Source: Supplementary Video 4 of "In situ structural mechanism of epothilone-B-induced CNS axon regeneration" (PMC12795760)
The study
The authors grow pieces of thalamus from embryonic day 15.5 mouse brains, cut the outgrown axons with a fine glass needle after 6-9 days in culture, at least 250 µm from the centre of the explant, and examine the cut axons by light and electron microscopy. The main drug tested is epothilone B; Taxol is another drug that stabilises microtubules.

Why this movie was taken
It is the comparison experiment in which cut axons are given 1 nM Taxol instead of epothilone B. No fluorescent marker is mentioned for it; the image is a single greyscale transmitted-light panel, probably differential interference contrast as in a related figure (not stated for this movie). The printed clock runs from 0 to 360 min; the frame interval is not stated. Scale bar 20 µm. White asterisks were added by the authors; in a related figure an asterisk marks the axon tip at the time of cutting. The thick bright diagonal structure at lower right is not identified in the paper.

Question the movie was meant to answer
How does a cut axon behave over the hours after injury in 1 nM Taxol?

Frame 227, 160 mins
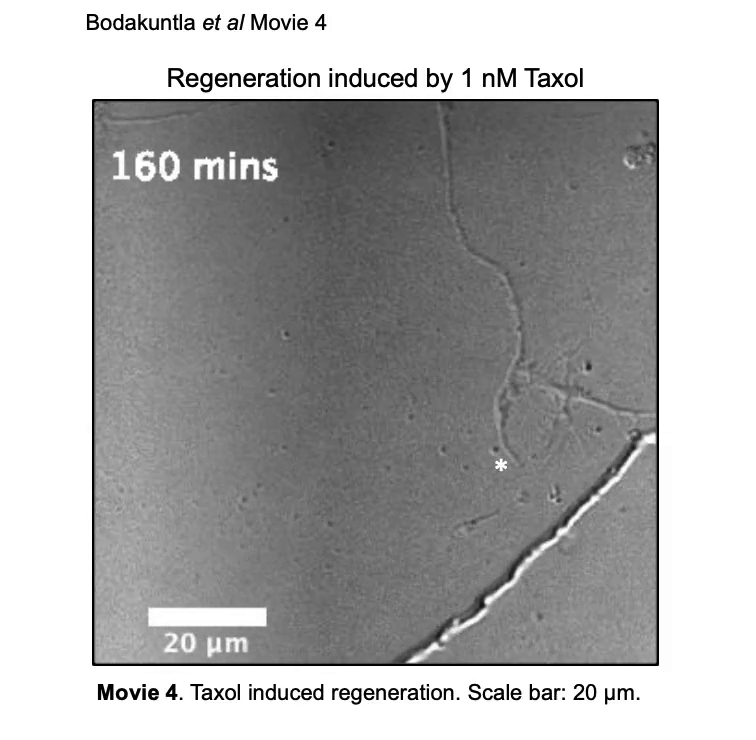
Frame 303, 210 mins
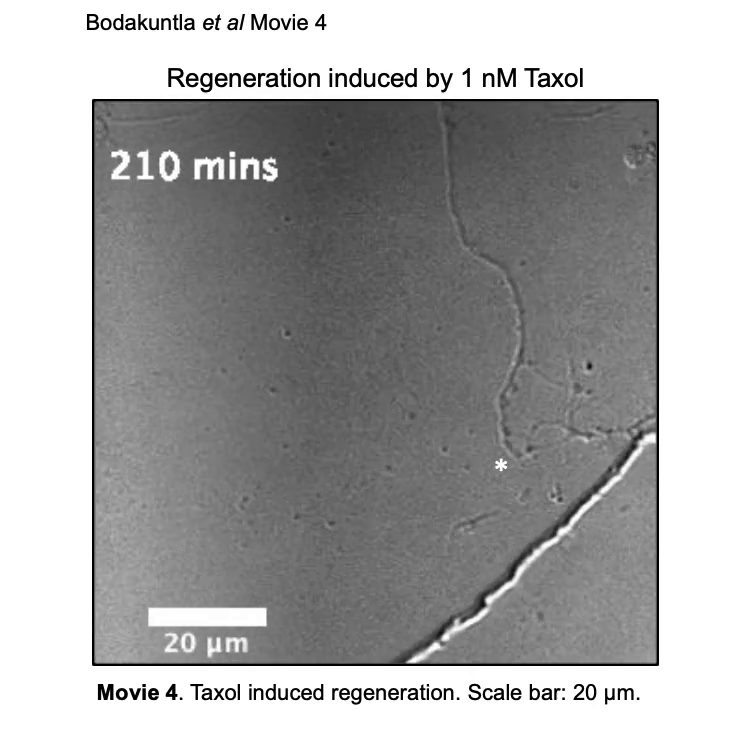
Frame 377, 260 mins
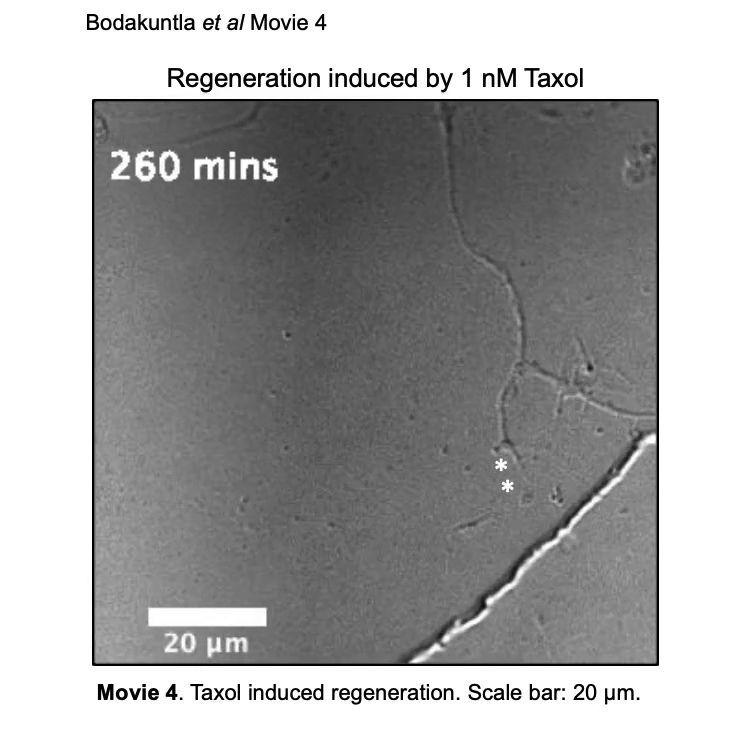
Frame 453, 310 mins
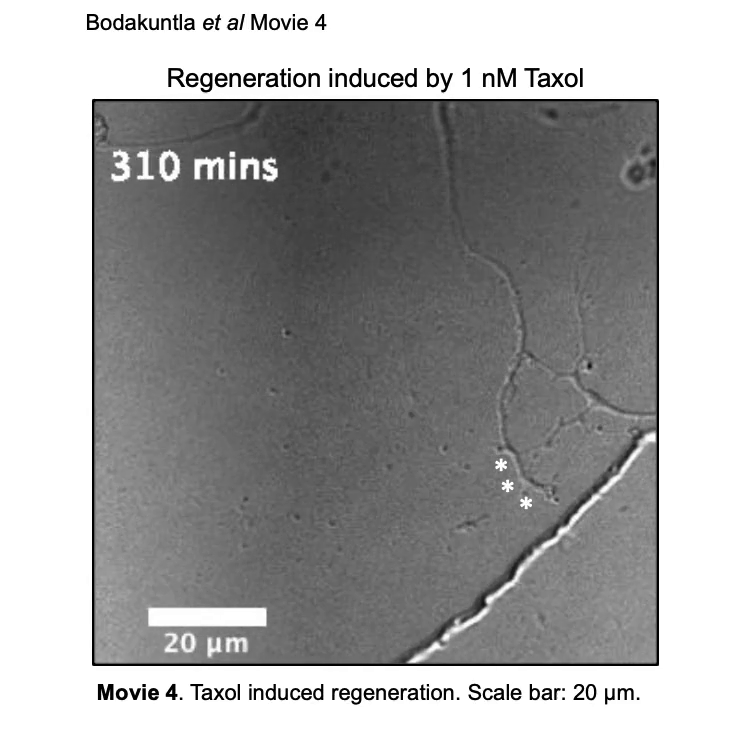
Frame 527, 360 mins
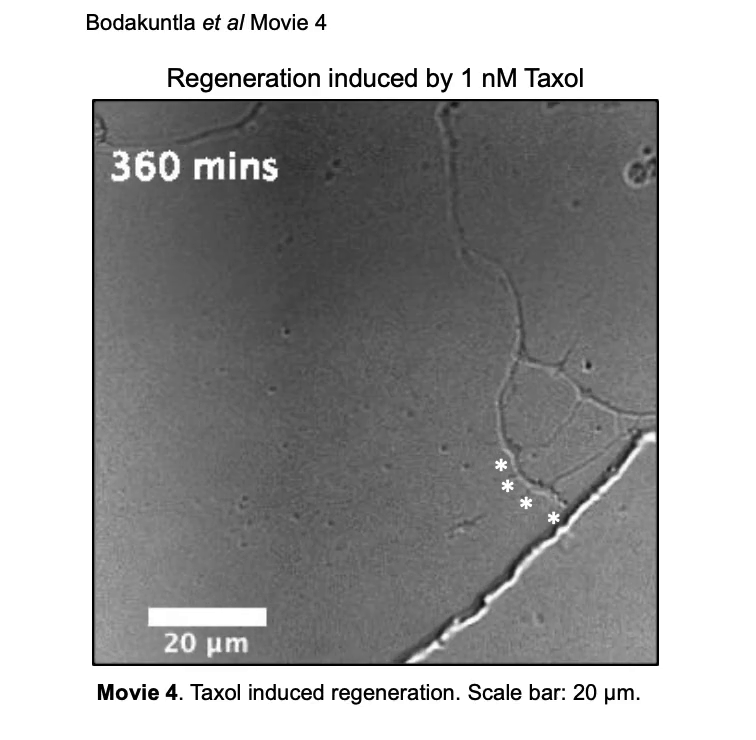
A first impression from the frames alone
Lasting regrowth starts only after a living growth cone has repeatedly touched the injured tip. Seen: the stump makes no lasting gain for more than four hours. Neighbour strands meet its tip at about 180-200, 220-240 and 280-300 min, and the lasting segment appears from 280 min. Inference: contact could supply adhesion, tension or a local signal that reawakens a stalled stump, so in this axon Taxol may be permissive rather than sufficient. Alternatives are chance timing, a slow recovery clock inside the stump, or some of the new material belonging to the neighbour. The background treats the drug as the only variable, so this is an uncontrolled second influence.

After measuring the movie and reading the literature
Cut axon regrows late, after a neighbour touches
In the one axon of the only Taxol movie, a cut nerve fibre makes no lasting gain for more than four hours and then regrows after repeated contact with a neighbouring fibre, but whether the contact mattered is untested.

The tests that would decide cause cannot be run: there is one Taxol axon, no isolated Taxol axon, and no membrane label. What follows is timing in 1 of 1 axon.

That timing holds. The movie contains 37 images, one every ten minutes, on a nearly still field. In the 18 usable readings up to 250 min the stump end stays within 1.6 um of the cut mark; it then advances about 10 um, mostly between 280 and 330 min. Eight earlier readings failed, several of them during contact, and rest on inspection. The neighbour reaches the shaft at 150-160 min and the tip in all seven images from 180 to 240; contact fades at 250-270 and is strong again at 280-300. A thin strand beyond the tip appears at 220-240 and is lost at 250; the lasting rise starts at 280.

The causal reading remains open. Contact precedes lasting growth by about 100 min, and one strand made during contact was lost. At 260 min new material beyond the tip returns while no contact is detected, and growth continues at 310 with contact at background. Two of 18 pre-contact images show marginal protrusion. These count against a simple trigger. In its favour, no clear protrusion precedes contact and the largest rise coincides with the renewed touch. The new segment crosses the neighbour's strands and does not follow them, which disfavours towing. Its contrast resembles the stump more than the neighbour strand, so stump ownership is likely but inferred; neighbour filopodia crossed the same ground at 170-180 min. Slow recovery inside the stump explains the record at least as well.

One 1 nM epothilone B panel shows a tip passing its cut mark without a visible arrival from ahead, but it fluctuates and starts slightly past the mark. It is a different drug and only weak evidence.

The paper treats this axon as validation that Taxol works. The neighbour is visible in Extended Data Fig. 1c but not mentioned in its legend. The panel labelled 300 min looks, by eye, like movie time 360.

Among papers opened, living axons guiding regrowth are known in peripheral nerve, and variable delay is a measured property of cut CNS axons in culture. Only this axon's order of events is left as new.

The practical lesson is modest: the single Taxol example is late and not isolated, so it is weak evidence that Taxol alone drives regrowth. Scoring isolated and contacted Taxol axons, with two membrane labels, would settle it.

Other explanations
1. Contact-aided restart through adhesion, tension or a local signal (about 20%). For: order of events; tip bends toward the neighbour at 180-230 min; no lasting gain in the 18 images before tip contact. Against: n = 1; 100 min lag; material returns at 260 min without detected contact; growth is not along the neighbour.
2. The lasting segment belongs wholly or partly to the neighbour (about 12%). For: neighbour filopodia cross beyond the stump tip at 170-180 min; the 230-240 strand starts at the stump/neighbour junction; no label. Against: continuity and contrast with the stump; the neighbour link is weaker and variable while the segment persists.
3. Imaging artefact: drift, focus, annotation or spliced frames (about 3%). The second asterisk, from 230 min, contaminated the 110-degree reading; it was excluded in a check and the result held.

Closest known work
Nearest: PMC7261940 (opened, passages): 'axon-facilitated axon regeneration', rat nerve growing along engineered living axons. Same: a living axon is linked to another's regrowth. Differs: growth along a scaffold in peripheral nerve, not restart of one stalled stump by transient touch.
PMC6008306 (opened, passages): zebrafish PNS; later axons fasciculate with pioneers and stall in lrp4 mutants. Differs: in vivo, glia-dependent.
PMC5779230 (opened, passages): laser axotomy of cultured CNS axons; regeneration initiation time is measured and rises with maturity. Supports an intrinsic delay.
PMC9897914 (opened, keyword passage only): low-dose Taxol and axon extension; no contact result in what was read.
PMC12795760 (opened): same axon, neighbour and delay not discussed in the passages read.
PMC5855093 (abstract only): axon-axon contact and CYFIP2 in growth cones.
Left as new: only the order of events in this one axon.

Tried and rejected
First montage missed the tip; redone. The polar map was saturated by static debris and asterisks; replaced by a background-subtracted strand detector with empty-site controls. Its 'below' reading was contaminated by the second asterisk; rerun at 40-85 degrees. The automatic tip trace failed in 8 of 26 images up to 250 min and at 280. Disfavoured but not excluded: towing or fasciculation (growth crosses the strands) and neighbour ownership (contrast and continuity favour the stump).

